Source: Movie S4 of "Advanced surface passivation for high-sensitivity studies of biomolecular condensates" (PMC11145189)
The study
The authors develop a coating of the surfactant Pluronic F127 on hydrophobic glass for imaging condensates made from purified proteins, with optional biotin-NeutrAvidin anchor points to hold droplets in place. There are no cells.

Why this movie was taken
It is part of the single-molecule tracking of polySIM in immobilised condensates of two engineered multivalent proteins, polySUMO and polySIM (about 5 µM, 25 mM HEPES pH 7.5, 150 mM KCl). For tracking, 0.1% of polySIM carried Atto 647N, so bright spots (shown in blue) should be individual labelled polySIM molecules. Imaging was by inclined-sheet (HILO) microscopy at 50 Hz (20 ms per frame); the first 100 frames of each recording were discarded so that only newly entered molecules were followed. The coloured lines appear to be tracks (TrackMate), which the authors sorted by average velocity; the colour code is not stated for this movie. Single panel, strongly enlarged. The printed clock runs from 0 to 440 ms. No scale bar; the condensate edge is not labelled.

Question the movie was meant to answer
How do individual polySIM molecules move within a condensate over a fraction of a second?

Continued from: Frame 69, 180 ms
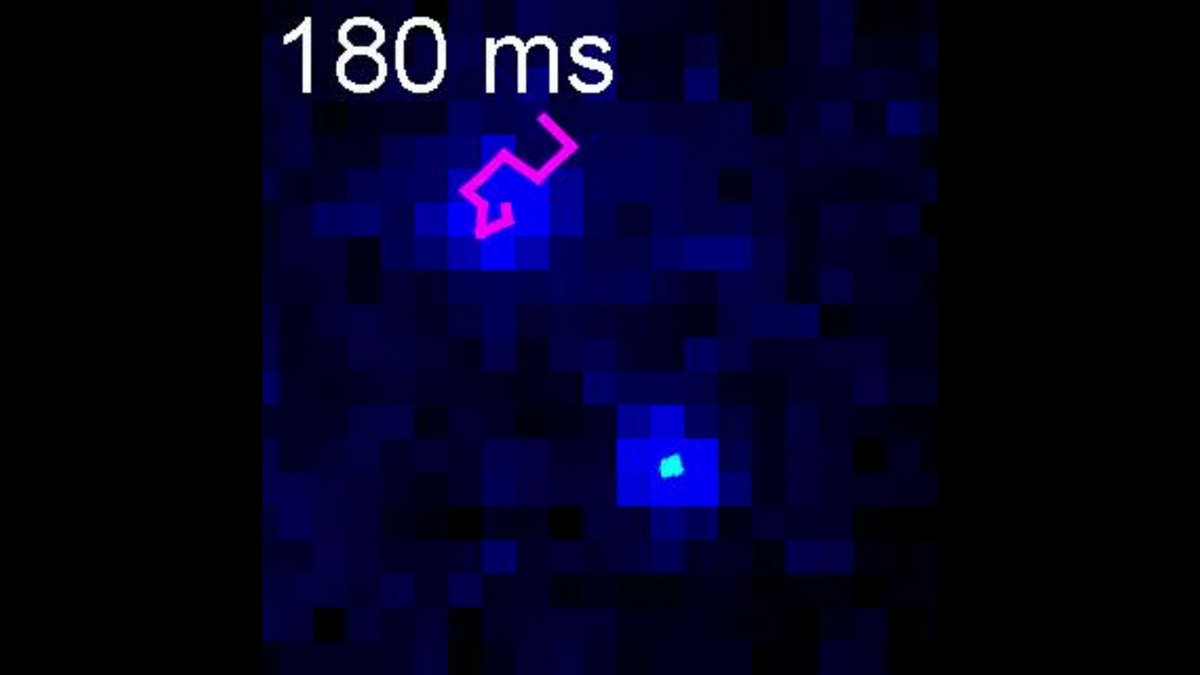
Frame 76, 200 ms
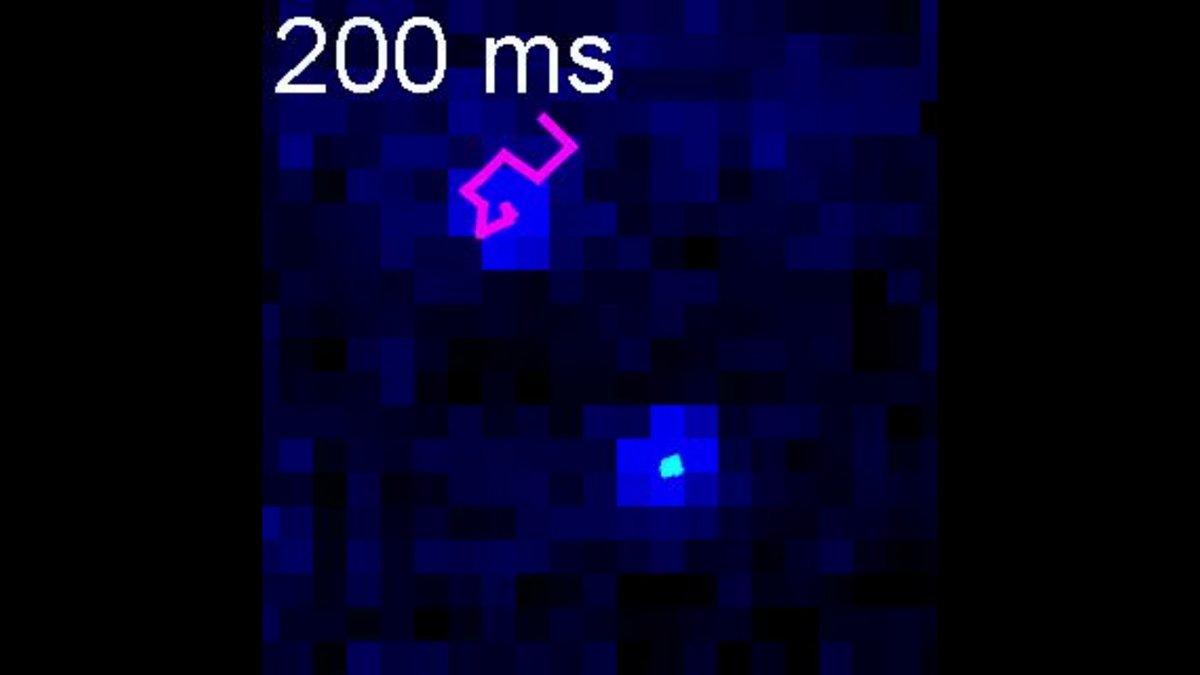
The upper polySIM chain has paused for a second step, as it would if more of its motifs had docked on SUMO domains and it had to wait for several to let go. It shifts by only about 0.3 camera pixels, its smallest step yet, and partly retraces the previous one, so much of this movement could be localisation error. For now it behaves much like the lower chain, about three pixels from its start.

Unlike the isolated short step at 100 ms, two in a row would be expected only a few percent of the time or less from diffusion at the earliest rate. That strengthens the case for slowing, although picking this stretch after the fact still inflates it, and 40 ms is too brief to call it capture. The signal has become compact again, which fits a quieter molecule, or a return to better focus after the broadening at 180 ms.

The lower chain remains held at 200 ms.

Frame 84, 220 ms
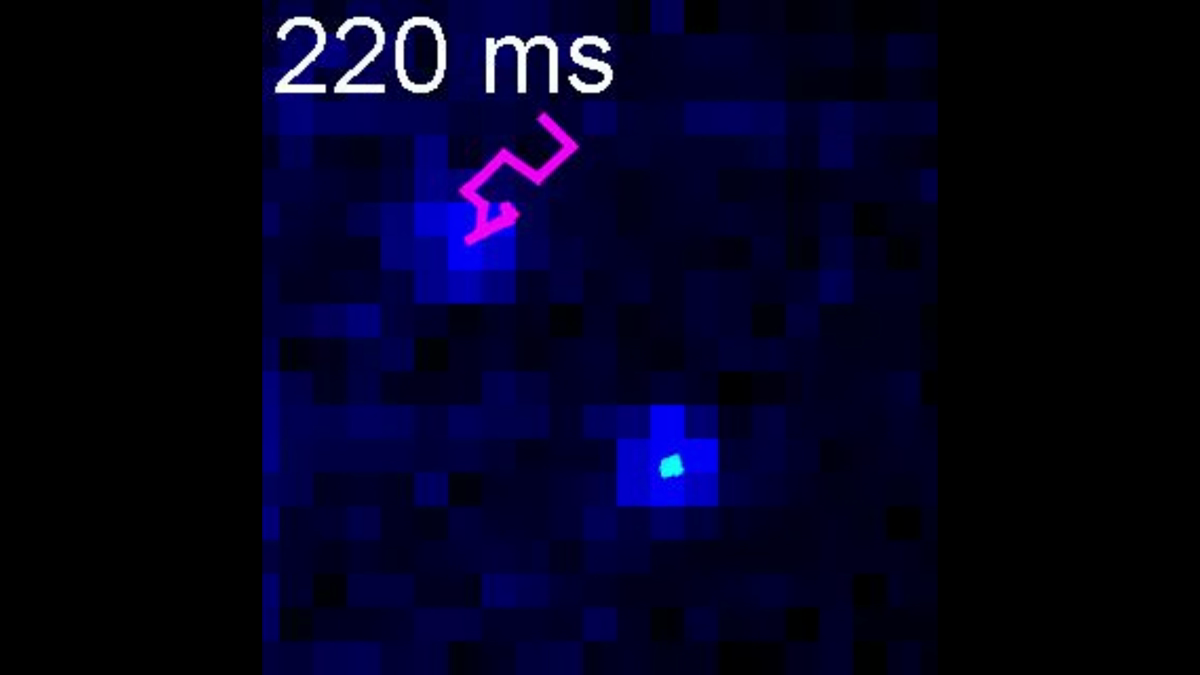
The upper polySIM chain has broken out of its pause, as it would if enough of its motifs let go of SUMO domains for it to move again. Its eleventh step, about 1.7 camera pixels, is its longest so far, and the whole signal shifts with it. Whatever slowed it at 180 and 200 ms lasted only about 40 ms, so the resemblance to the lower chain was temporary. Brief holds between longer moves are what exchanging SUMO-SIM contacts would give, but one such episode could still be chance.

The chain runs back along its 140-160 ms step and slightly past its 140 ms position, now a little over four pixels from its start, its farthest yet. It sits only at the edge of the patch it has occupied since 100 ms, so escape from a loose pocket is not shown. Its signal is broader and dimmer, consistent with motion during the exposure.

The lower chain remains held at 220 ms.

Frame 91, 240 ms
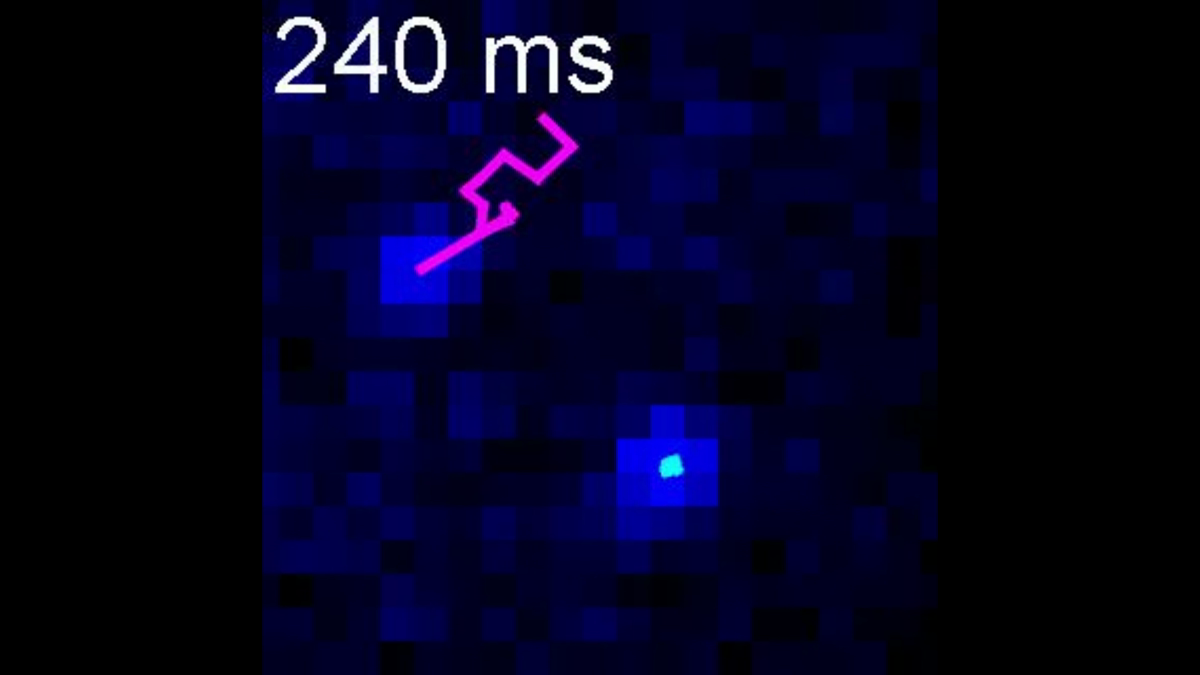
The upper polySIM chain has left the patch where it lingered from 100 to 220 ms, travelling freely for a second step. It moves about 1.5 camera pixels, nearly as far as in the previous step, and its whole signal moves too. If a pocket or tether had confined it, that restraint was temporary, as expected in a network whose SUMO-SIM cross-links keep exchanging.

The step continues almost straight along the previous heading. One such pair does not show directed motion: the chain is now nearly six pixels from its start, and twelve random steps of these sizes would reach that far about one time in ten. Its compact signal despite this long step weakens the suggestion at 220 ms that broadening came from motion during the exposure; focus or dye fluctuation could explain it.

The lower chain remains held at 240 ms, again ruling out shared droplet drift.

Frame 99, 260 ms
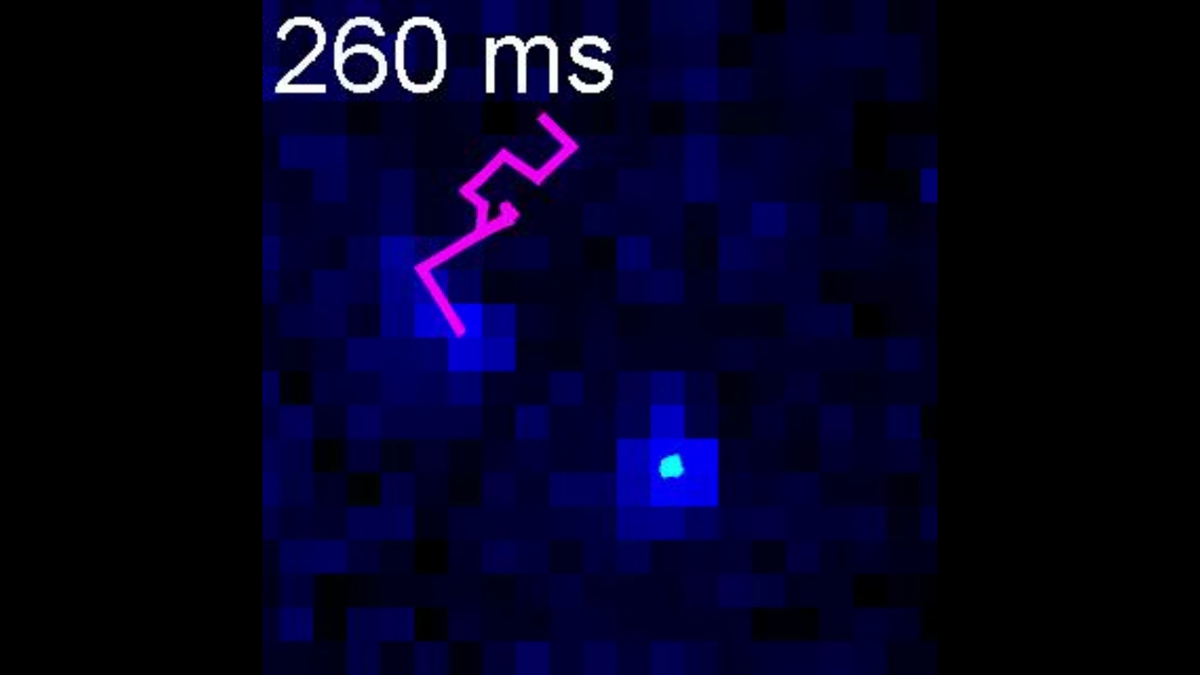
The upper polySIM chain takes its longest step yet, about 2.2 camera pixels, as it might while few of its motifs are docked on SUMO domains. Its signal stretches along the path, with a faint tail near its previous position and the brightest part close to the new one, as expected if it travelled during the 20 ms exposure. A direction-matched smear is better evidence of motion than the earlier broadening, though noise contributes in so dim a signal.

The turn is about a right angle, so the straight run at 220-240 ms did not persist. The chain is now nearly seven pixels from its start, which thirteen random steps of these sizes would reach about one time in ten. Its last three steps are clearly longer than those while it lingered, which hints at alternating slow and fast periods, but the earliest rate would give three this large roughly one time in fifteen.

The lower chain remains held at 260 ms.

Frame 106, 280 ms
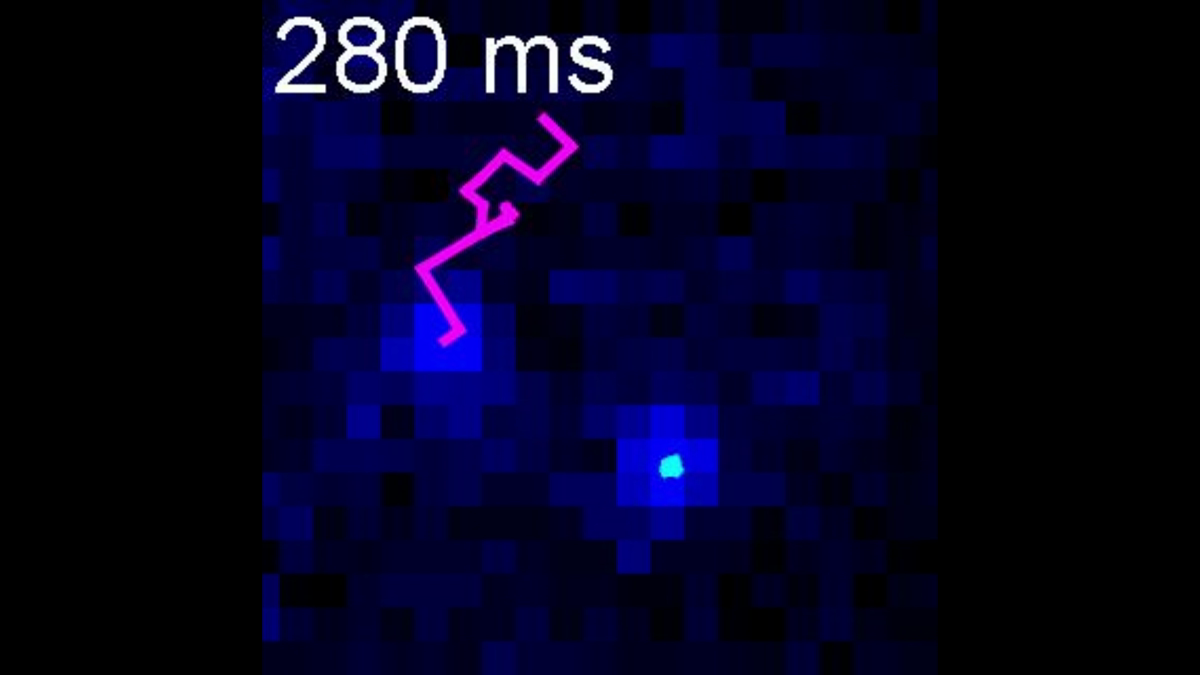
The upper polySIM chain has slowed sharply after its run of three long steps, possibly because several of its motifs have docked on SUMO domains again. Its fourteenth step is only about 0.6 camera pixels, roughly a quarter of the previous one, and turns by about a right angle. Part of it could be localisation error, since the stretched signal at 260 ms made that position less certain.

The tail has now gone and the signal is more compact and brighter, as expected if the chain travelled little during this exposure. That supports reading the earlier stretch as motion, although focus or dye fluctuation could contribute. The earliest rate would give a step this short about one time in six, so a new hold is not established. The slowing leaves the chain a little over seven pixels from its start, with no pull back toward its old patch.

The lower chain remains held at 280 ms.

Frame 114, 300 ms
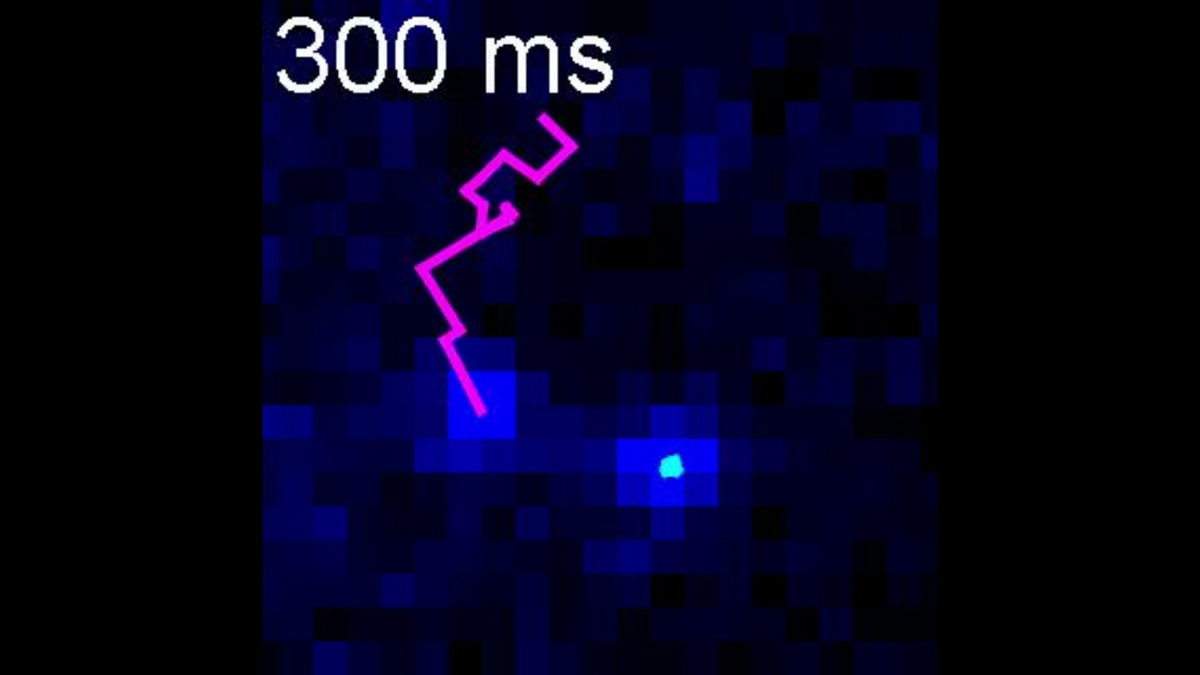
The upper polySIM chain has broken free of its brief slowing, so the short step at 280 ms was not a lasting hold. Its fifteenth step is its longest yet, about 2.4 camera pixels, and the whole signal shifts with it, as it might with few motifs docked on SUMO domains. Since 200 ms its mean-square step has been about six times that while it lingered. This fits alternating slow and fast periods, but both stretches were chosen after the fact, and steady diffusion at one rate can also throw up such contrasts.

The chain resumes almost the heading of the 260 ms step and is now about nine pixels from its start, a distance that random steps of these sizes would reach about one time in twenty-five. A looser path through the network could favour this, but chance remains possible. Its signal stays about as bright and only slightly broader, with no tail as clear as at 260 ms despite the long step, which weakens the earlier reading of a smear from motion.

The lower chain remains held at 300 ms, still nearly six pixels away, so the two identities are not confused.

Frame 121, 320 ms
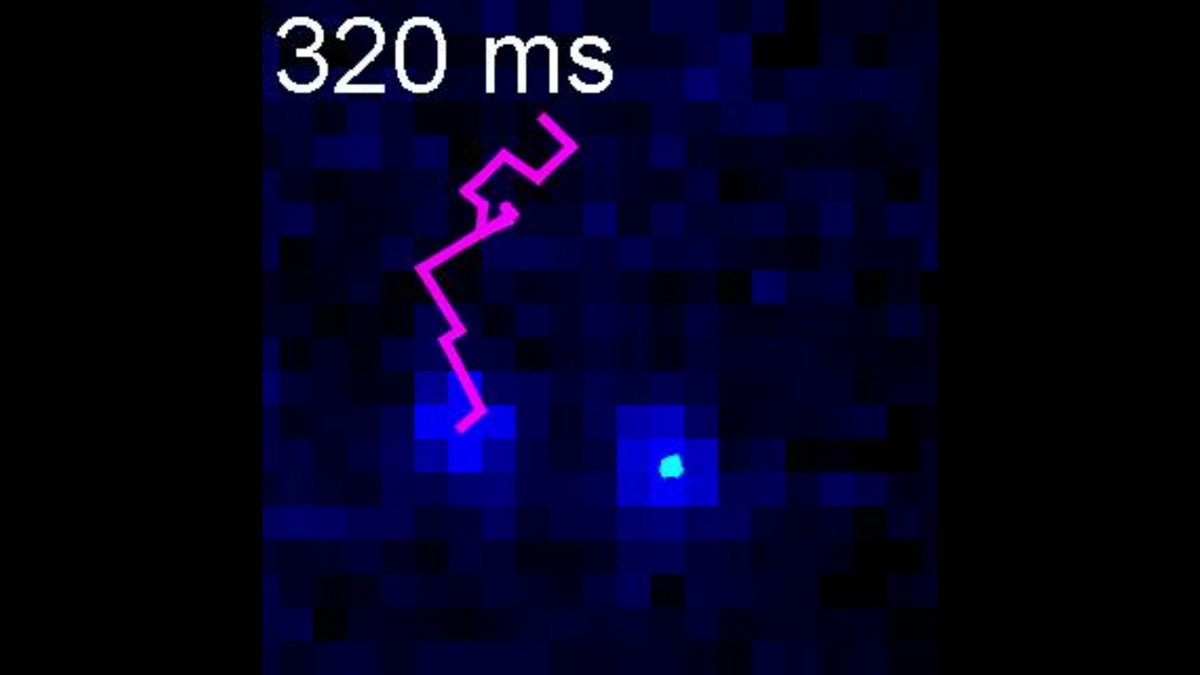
The upper polySIM chain has slowed again, perhaps because some of its motifs have docked on SUMO domains after the longest run. Its sixteenth step is only about 0.8 camera pixels, a third of the previous one, and turns by nearly a right angle. The compact, bright signal shifts the same way, so most of the step is probably real. The last four steps have gone long, short, long, short. If binding causes this, the chain would be gaining and losing partners within about 20 ms. Yet a freely diffusing chain at its average rate since 200 ms would make a step this short about one time in five, so the multi-frame "fast period" suggested earlier looks less uniform.

The chain is now about nine and a half pixels from its start, which random steps of these sizes would reach roughly one time in thirty-five; an easier path remains possible.

The lower chain remains held at 320 ms.

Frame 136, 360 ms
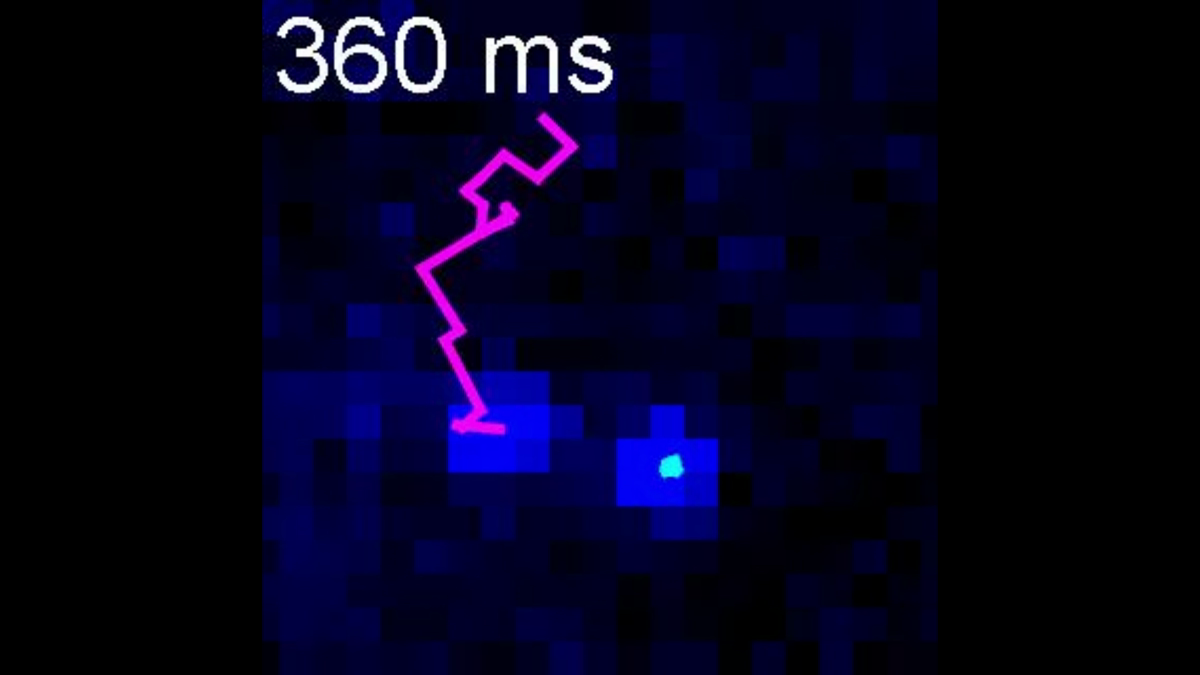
The upper polySIM chain has paused and then moved on, as it would if enough of its motifs let go of SUMO domains. Between 320 and 340 ms it barely moves, about 0.1-0.2 camera pixels. This is its smallest step yet and within localisation error, so for that moment it is as still as the lower chain. By 360 ms it has gone about one and a half pixels toward the lower chain, its whole bright signal shifting with it. If SUMO contacts caused the stop, they yielded within about 20-40 ms, much like the 180-200 ms pause. Yet among eighteen random steps, one this small would turn up about one time in five.

The move partly reverses the 320 ms step, leaving the chain about nine and a half pixels from its start. The outward run has stalled, which slightly weakens the case for an easier path.

The lower chain remains held through 360 ms.

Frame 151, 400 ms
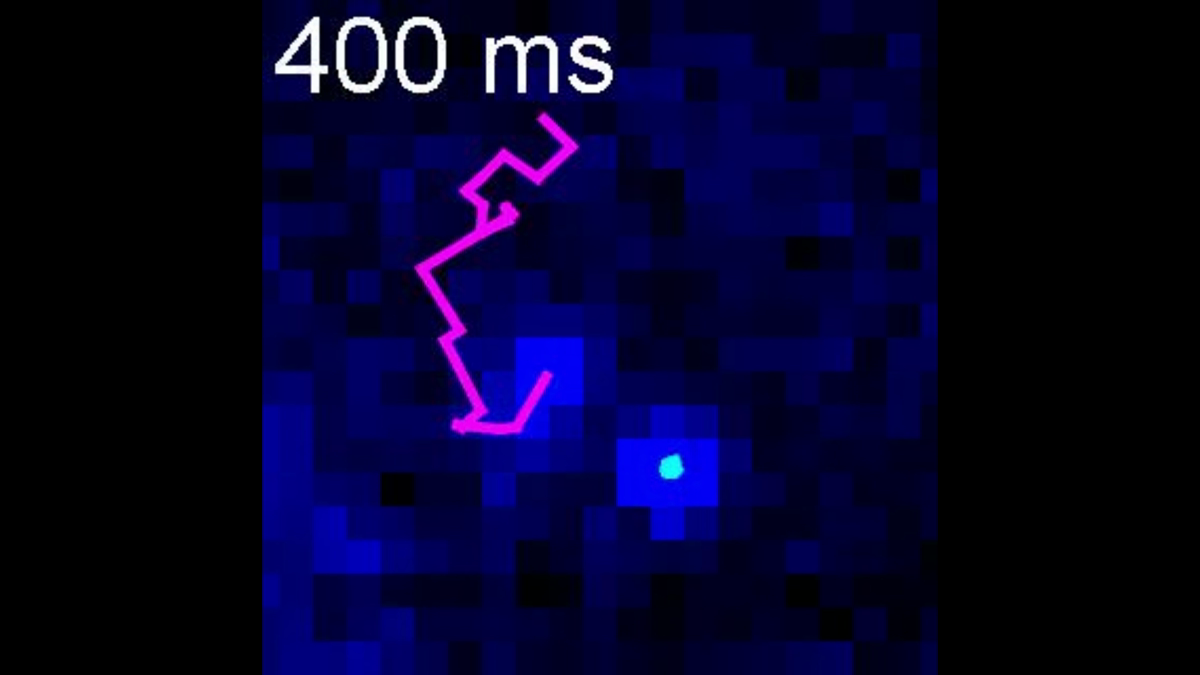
The upper polySIM chain slows and then jumps back toward where it came from, as it might if a brief partial hold on SUMO domains gave way. From 360 to 380 ms it shifts only about 0.4 camera pixels, some of which may be localisation error. By 400 ms it has gone nearly two pixels at a turn of roughly 50 degrees. Most of its signal moves with it and leaves a dimmer tail along the new path, consistent with motion during the exposure, though noise contributes.

The chain is now about 7.7 pixels from its start, down from about 9.5. Twenty random steps of these sizes would reach that far about one time in six or seven, so the easier path or outward bias suggested earlier is no longer needed. The reversal fits diffusion through exchanging contacts, although an elastic pull from the network is possible.

The lower chain remains held through 400 ms, so droplet drift did not cause the return.

